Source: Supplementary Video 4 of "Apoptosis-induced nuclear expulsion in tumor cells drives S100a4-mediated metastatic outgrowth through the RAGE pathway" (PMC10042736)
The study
The authors treat cultured mouse and human cancer cells with drugs that induce cell death, film their chromatin, and test whether material from dying tumor cells affects surviving ones. One enzyme they test is Padi4, a calcium-dependent enzyme that citrullinates histones.

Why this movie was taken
It is the Padi4-knockout counterpart to a movie of 4T1 cells given the same drug. It shows mouse 4T1 mammary tumor cells lacking Padi4, serum-starved and treated with the calcium ionophore A23187. Green is H2B-GFP, a histone tag marking chromatin. The grey layer appears to be transmitted light, though the caption does not say so. There is a single panel of 60 frames. The printed clock runs from 00:00 to 09:50, about 10 clock units per frame; whether it reads hours:minutes or minutes:seconds is not stated. When the ionophore was added relative to 00:00 is not given. Scale bar 20 µm.

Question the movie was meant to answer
What happens to the chromatin and the cell body of Padi4-knockout cells during ionophore treatment?

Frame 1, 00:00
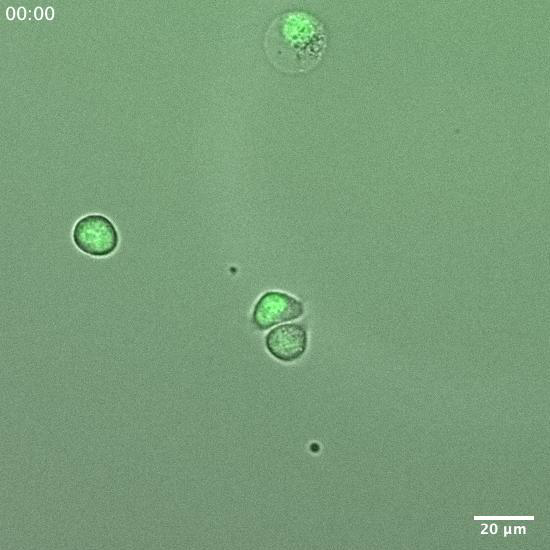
These 4T1 mammary tumor cells carry H2B-GFP in their nucleosomes, so the signal reports where chromatin lies and how densely it is packed. A living cell keeps cytosolic calcium near 100 nM by pumping it out or into stores. A23187 carries calcium across membranes and defeats that control, which can activate proteases, damage mitochondria and weaken the plasma membrane. In neutrophils, high calcium also activates Padi4, which turns positively charged histone arginines into neutral citrulline, loosening chromatin so that it can spill out. With Padi4 missing, the movie asks how much chromatin decondensation and release calcium overload can still cause, and whether the cell body still dies.

Three cells still look intact: they are compact, about 14 µm across, with sharp, refractile edges, and chromatin stays inside them. They are rounded, one with a blunt cytoplasmic bulge, so they are poorly spread, perhaps from serum starvation, recent plating or the drug itself. One of the touching pair has much weaker H2B-GFP, probably lower expression. The fourth cell is already different: it has ballooned to about 20 µm, with a faint outline, clear cytoplasm, and granules gathered beside a clumpy, off-center nucleus. This suggests necrotic-type swelling, with its chromatin still confined.

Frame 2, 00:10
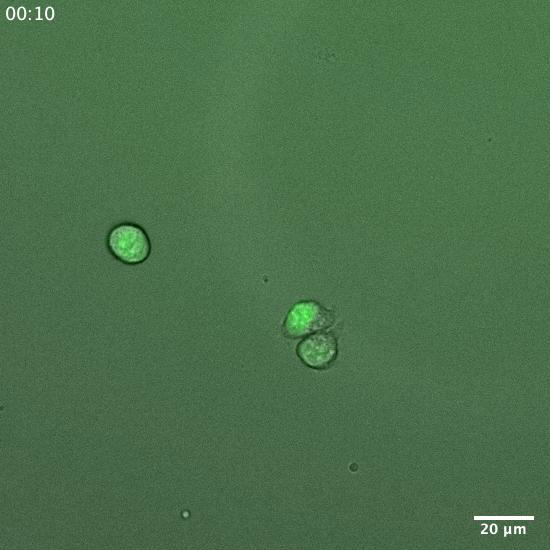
The swollen cell has gone within one interval, while the three compact cells still hold their chromatin. Only faint granules lie about where it should be after the whole field's shift. A dying cell that has lost its grip could have lifted away, or its weakened membrane could have burst and scattered its contents. The absence of any H2B-GFP patch or spreading cloud makes detachment somewhat likelier, but the rupture itself was not caught, so this is not evidence of chromatin release.

In the upper cell of the pair, the cytoplasmic bulge is now more granular, with a thin, ragged margin beyond it. This could be membrane spreading or early calcium-driven damage to the cortex; a focus change also alters the edges, so I would not choose yet. Its nucleus remains bounded and dense. The lone cell and the dim partner keep their size and closed outlines, so neither shows the ballooning seen in the lost cell.

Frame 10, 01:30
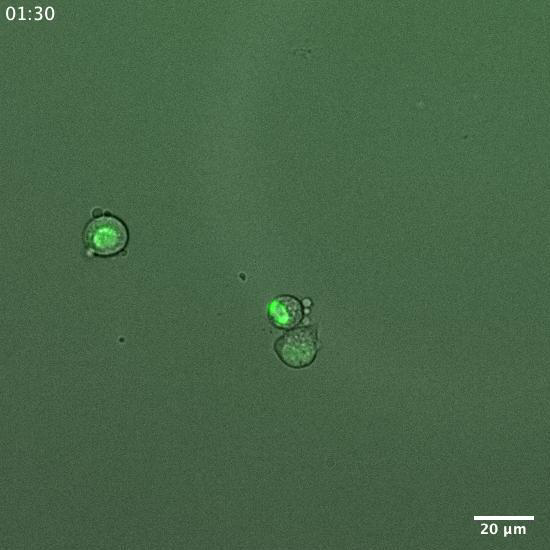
Two of the three remaining cells have gone through a burst of blebbing and drawn their chromatin inward, an apoptosis-like sequence rather than chromatin spilling. The lone cell blebs first, by 00:20, and the upper cell of the pair by 00:30. Blebs form where pressure from actomyosin contraction pushes membrane off a weakened cortex; calcium could drive this through myosin light-chain kinase and calpain, or caspases by cleaving ROCK1, which apoptotic cells need for forceful contraction and blebbing (PMC8087448).

The upper cell's contraction is strong enough to squeeze its nucleus almost out of the cytoplasm. At 00:30 the chromatin fills a smooth ball about 9 µm across at the edge of the bleb mass, with a short tail of H2B-GFP pointing back into it. The ball keeps its sharp edge and is drawn back as the blebs subside, so by 01:20 nucleus and cytoplasm share one round body again. This resembles a nuclear exit that stalls, without unravelling.

By 01:30 H2B-GFP covers roughly a quarter to a third less area in both cells: a smaller central mass in the lone cell, a dense mass against one side in the upper cell, and none evident in the blebs. In the upper cell it first gathers around a dim core, clearest at 01:10. Such compaction fits the absence of Padi4 but cannot prove it is the cause. The dim partner has not blebbed, and its weak signal shows no clear condensation.

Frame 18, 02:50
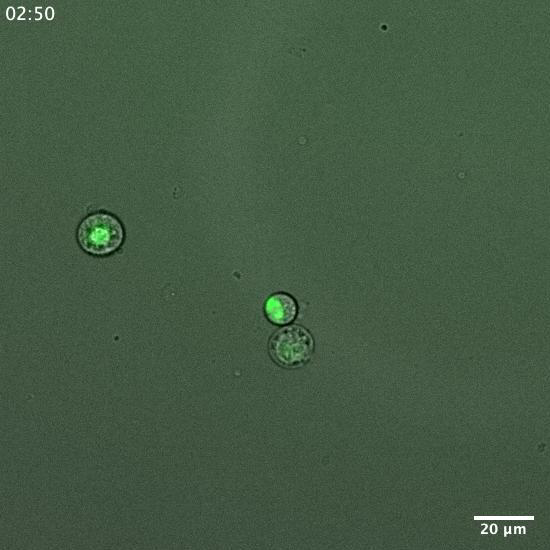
The dim partner now begins to fail, by swelling and rounding rather than by a blebbing burst. It widens slowly from about 13 to 14 µm while keeping its angular shape to about 02:20, then by 02:50 is a near-perfect sphere about 15 µm across, with a thin, faint outline, a clear rim and dark vacuole-like granules inside. Probably its cortex has lost tension and ion pumping is failing, so water enters; the lost cell looked similar. Its weak H2B-GFP is patchier, but stays within the cell.

The two cells that blebbed earlier take different forms. The upper one loses its remaining blebs and tightens to about 11 µm, its dense chromatin still pressed to one side, as in apoptotic shrinkage. The lone cell instead enlarges slightly, from about 14 to 15 µm, as granules fill its cytoplasm, while its chromatin contracts to a ragged central mass by about 02:00 and then holds that size. This resembles pyknosis with early swelling, so calcium overload may be mixing death routes. Without Padi4, chromatin is condensing in both, and no H2B-GFP appears outside any cell.

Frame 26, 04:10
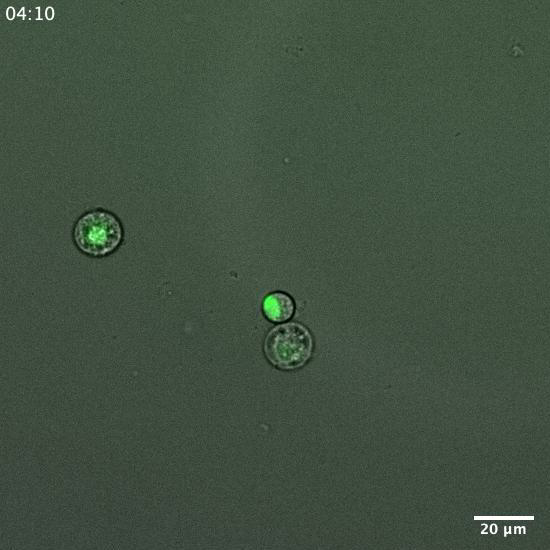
The rapid changes have given way to slow, steady swelling in two of the cells. The dim partner grows from about 15 to 17 µm across, roughly a third more volume if it is a sphere. Such slow swelling would fit ions leaking in faster than failing pumps remove them, while trapped macromolecules keep drawing in water. Its membrane still forms a closed outline, so there is no sign of rupture. Its H2B-GFP stays in part of the granular interior and is as bright above the surrounding haze as before; the whole field dims because that haze falls, so there is no evidence of chromatin loss.

The lone cell also enlarges, from about 15 to 16 µm, with its ragged chromatin mass still central and unchanged in size. The upper cell stays near 11 µm with its dense chromatin against one side, so neither nucleus is decondensing. No H2B-GFP spreads beyond any cell, so without Padi4, sustained calcium stress has not produced visible chromatin release here.

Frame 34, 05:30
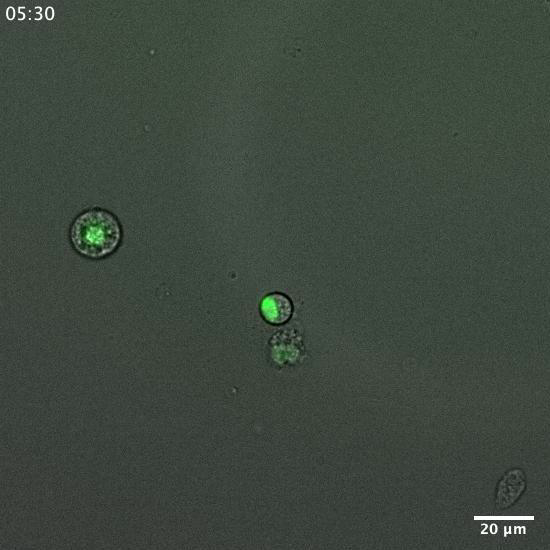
The dim partner has lysed, ending its slow swelling in abrupt membrane failure. Its smooth, refractile outline is intact at 04:10; by 04:20 a ragged, granular remnant about 12-14 µm across is left, with a very faint arc beside it that lasts several intervals and is probably the collapsed or emptied membrane. Probably the stretched, calcium-damaged membrane tore and soluble cytoplasm escaped, while organelles and cytoskeleton held together; in other cells NINJ1 assembles in the membrane and ruptures it (PMC10307626), but nothing here tests it.

Its chromatin does not pour out. H2B-GFP stays in two adjoining, bounded lobes that barely change through 05:30, so bulk chromatin remains packed after lysis. This fits a lack of Padi4-driven decondensation, without proving it. The remnant also makes detachment likelier for the cell lost at 00:10, which left no such chromatin.

The shrunken upper cell remains closed and nearly unchanged. The lone cell is closed too but keeps swelling, from about 16 to 17 µm, close to a fifth more volume, around a chromatin mass of unchanged size. A granular body without visible H2B-GFP settles about 100 µm away at 04:50 and turns; it is probably a drifting dead cell or fragment of unknown origin.

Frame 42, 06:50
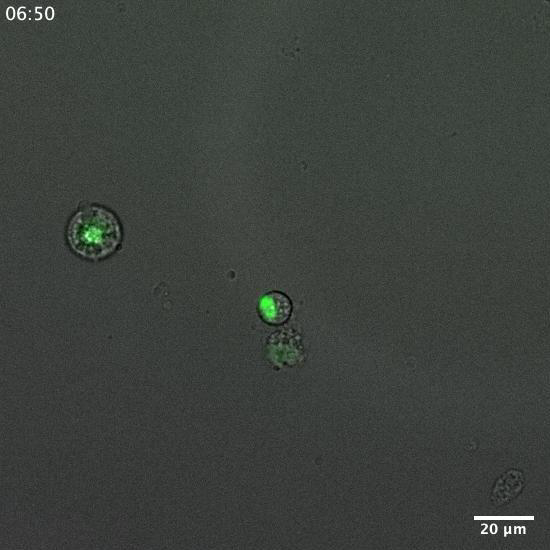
The lone cell is probably moving slowly toward the swollen state its lysed neighbor passed through. It enlarges from about 17 to nearly 19 µm across, and from 06:30 its rim is thinner, with a small protrusion on its upper edge, joined by 06:40 by a bead on its lower side. These could be late blebs where membrane has come off a degraded cortex. Active contraction seems less likely, because the cell isn't rounding and constricting as it did in its early blebbing burst. Hints of both structures appear earlier, so focus may exaggerate their onset. Its H2B-GFP stays in a ragged central mass, set apart from the enlarging cytoplasm.

The upper cell holds at about 11 µm with chromatin still packed to one side. Its edge fades at 06:40 and partly recovers, so this is probably focus, not lysis.

The chromatin of the lysed remnant has begun to loosen. Its two lobes lose their edges and the H2B-GFP spreads over about half as much area again, while its total stays the same and the other two nuclei stay sharp, so neither dimming nor focus explains it. The spread stays within the granular remnant and no cloud forms. With Padi4 absent, slow swelling of chromatin in the diluted cell contents, or protease damage to its scaffold, are possible causes.

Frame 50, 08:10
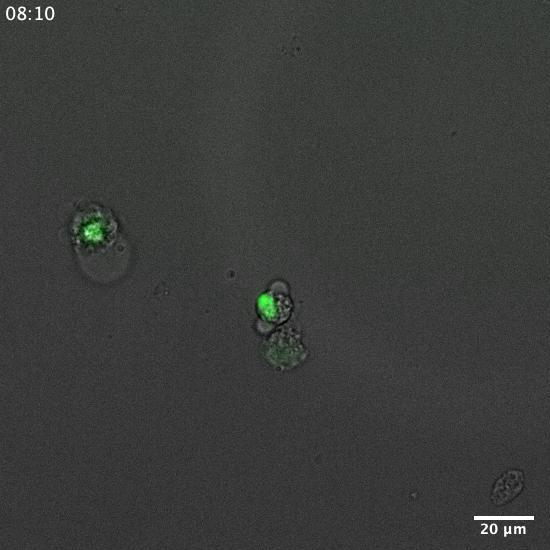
The two cells that had stayed closed now fail by ballooning, probably because their membranes have become leaky or lifted off a degraded cortex and water is pushing in. The lone cell is still round at 07:00, bulges on its lower side by 07:20, and has several blebs at 07:30. By 08:00 one clear, organelle-free balloon about 18 µm wide dominates, while its granules draw back around the chromatin. Its sharp rim has faded, which suggests cytosol has been diluted or lost. The balloon keeps an outline, but membrane can stay in place after becoming permeable.

The upper cell stays smooth and round but swells from about 11 to 12 µm between 06:50 and 08:00, reversing its earlier shrinkage, then throws out two clear blebs on opposite sides by 08:10. This looks like secondary necrosis after apoptosis-like shrinkage: volume control fails first, then the membrane gives way at weak points.

In the lone cell, the central H2B-GFP mass keeps its size as the body around it collapses; in the upper cell it stays against one side. None enters the balloons, so in these Padi4-lacking cells the cell body fails while the chromatin remains packed. The lysed neighbor differs: its lobes have merged and its H2B-GFP now spreads over most of the slightly wider remnant, with little change in total, so its chromatin keeps loosening in place.

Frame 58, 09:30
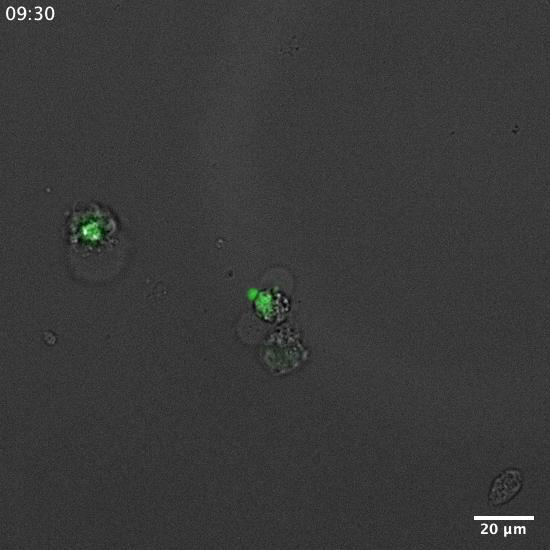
The upper cell now pushes a small parcel of H2B-GFP out of its compact body, the first lasting exit in this movie. The chromatin edge becomes pointed by 08:40, a knob emerges by 08:50, and by 09:00 it is round and about 4 µm wide, then barely changes. This looks like nuclear material herniating through a weakened envelope and cortex, perhaps still inside a membrane bleb. Histone that has come off DNA could give the same signal. The remaining nuclear mass turns patchier and loses about a third of its peak brightness while the lone cell's changes little, so some chromatin may also be loosening there, but no cloud spreads. Without Padi4, then, a limited, bounded extrusion can still occur.

The cell's two clear balloons had already grown, from about 6 to 10-11 µm, while their outlines faded, as expected if water enters and cytosol dilutes or leaks. The knob emerges beside the nucleus, apart from both balloons.

The lone cell keeps its faint balloon and central chromatin, and has probably reached its end state. The lysed remnant holds its shape but its spread H2B-GFP fades by nearly half. Thinning or loss of loosened chromatin would do this; because the background haze has reached zero on this display, weak signal may also be cut off.

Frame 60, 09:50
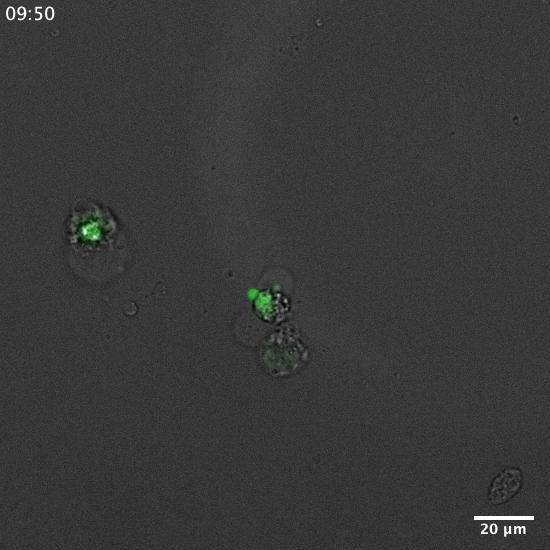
A second, smaller bead now appears on the upper cell, while the rest of the system has nearly stopped changing. It is only a speck at 09:30 and clearer by 09:50, about 2 µm wide, refractile and with about a fifth of the first parcel's H2B-GFP, at the base of the upper balloon. It may mark another weak point in the nuclear envelope, though a chromatin fragment, shed histone or a granule with little chromatin would fit too. It lies in or over the balloon, whereas the first parcel emerged apart from both balloons. Both stay compact, and the first keeps its size, so neither is unravelling.

The lone cell's chromatin remains a tight central mass. The lysed remnant stays in place, but its spread H2B-GFP is now barely above the display floor.

By the end, these Padi4-lacking cells have swollen, ballooned or lysed. Chromatin stays mostly packed in two of them and has loosened within the remnant of the third, without a wide cloud. Padi4 is therefore not needed for this death; whether it is needed for wider chromatin release requires the matching movie.

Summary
A23187 lets calcium flood cells that normally keep it near 100 nM, which can activate proteases, damage mitochondria and weaken membrane and cortex. These 4T1 cells also lack Padi4, so that route to histone citrullination and chromatin loosening is missing. Four cells start in view, one already swollen; it disappears by 00:10, probably by detaching.

The lone cell blebs by 00:20 and the upper cell of the touching pair by 00:30, when its nucleus is squeezed to the edge of the bleb mass as a 9 µm ball, then drawn back by 01:20. By 01:30 both have drawn their chromatin into denser masses, as in apoptosis. The dim partner instead rounds by 02:40, swells to about 17 µm, and lyses between 04:10 and 04:20, leaving a granular remnant that still holds H2B-GFP. From about 05:30 that chromatin slowly spreads within the remnant. The upper cell shrinks to about 11 µm, then swells to 12 µm by 08:00, while the lone cell slowly enlarges to about 19 µm. Both then push out clear balloons, the lone cell from about 07:20 and the upper cell by 08:10, probably as membranes leak and water enters. From 08:50 the upper cell extrudes one bounded parcel of H2B-GFP, then perhaps a smaller one by 09:50.

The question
The movie answers this partly. The three cells that can be followed lose their normal bodies by blebbing, shrinking, swelling, lysis or ballooning. Chromatin stays mostly packed in two of them (01:30, 08:10). In the lysed third it stays in tight lobes at first (05:30), then spreads to roughly twice the area by 08:10, but only within the remnant. No wide H2B-GFP cloud appears. The upper cell extrudes a compact parcel (08:50). Padi4 is therefore not required for these death-like changes, for limited extrusion or for slow loosening after lysis.

The matching movie of 4T1 cells given the same drug looks different: one cell's H2B-GFP expands from about 18 µm across at 00:20 to about 42 µm by 01:20, and several others fill swollen spheres 20 µm or more wide. This fits a role for Padi4 in wide chromatin release; later work also reports that nuclear expulsion in tumor cells depends on Padi4 (PMC12317086). Three cells cannot prove it: more cells and a rescue are needed. The display may hide thin chromatin late on, the start of drug exposure is unknown, and no viability dye dates membrane failure.

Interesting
1. Touching cells take different routes: one blebs and shrinks, while its dim neighbor swells and lyses; only the lysed one's chromatin loosens broadly. Caspase activity, ATP or calcium load may decide the route, and calpain, which works alongside PAD4 in calcium-triggered neutrophils (PMC6817590), may loosen the chromatin. The difference is clear, its cause a guess. Image calcium, ATP and caspase-3 reporters together, with and without caspase or calpain inhibitors.

2. The balloons are clear, while granules and chromatin stay clustered in the old cell body. Membrane may lift off a cytoskeletal gel that still holds the organelles. I am confident of the separation, less so of the gel. Label membrane, actin and keratin, and add propidium iodide and sized dextrans to time permeability; test osmotic protection.

3. The upper cell's nucleus is pushed outward twice: as a whole ball at 00:30, which is drawn back, and as a 4 µm parcel from 08:50, which stays out. The first probably reflects contraction, the second herniation at a weak point in the nuclear envelope. Both movements are clear, their causes and the later 2 µm bead less so. Image lamin and a DNA dye with H2B-GFP, block myosin during the blebbing burst, and apply DNase to see whether any DNA is exposed.

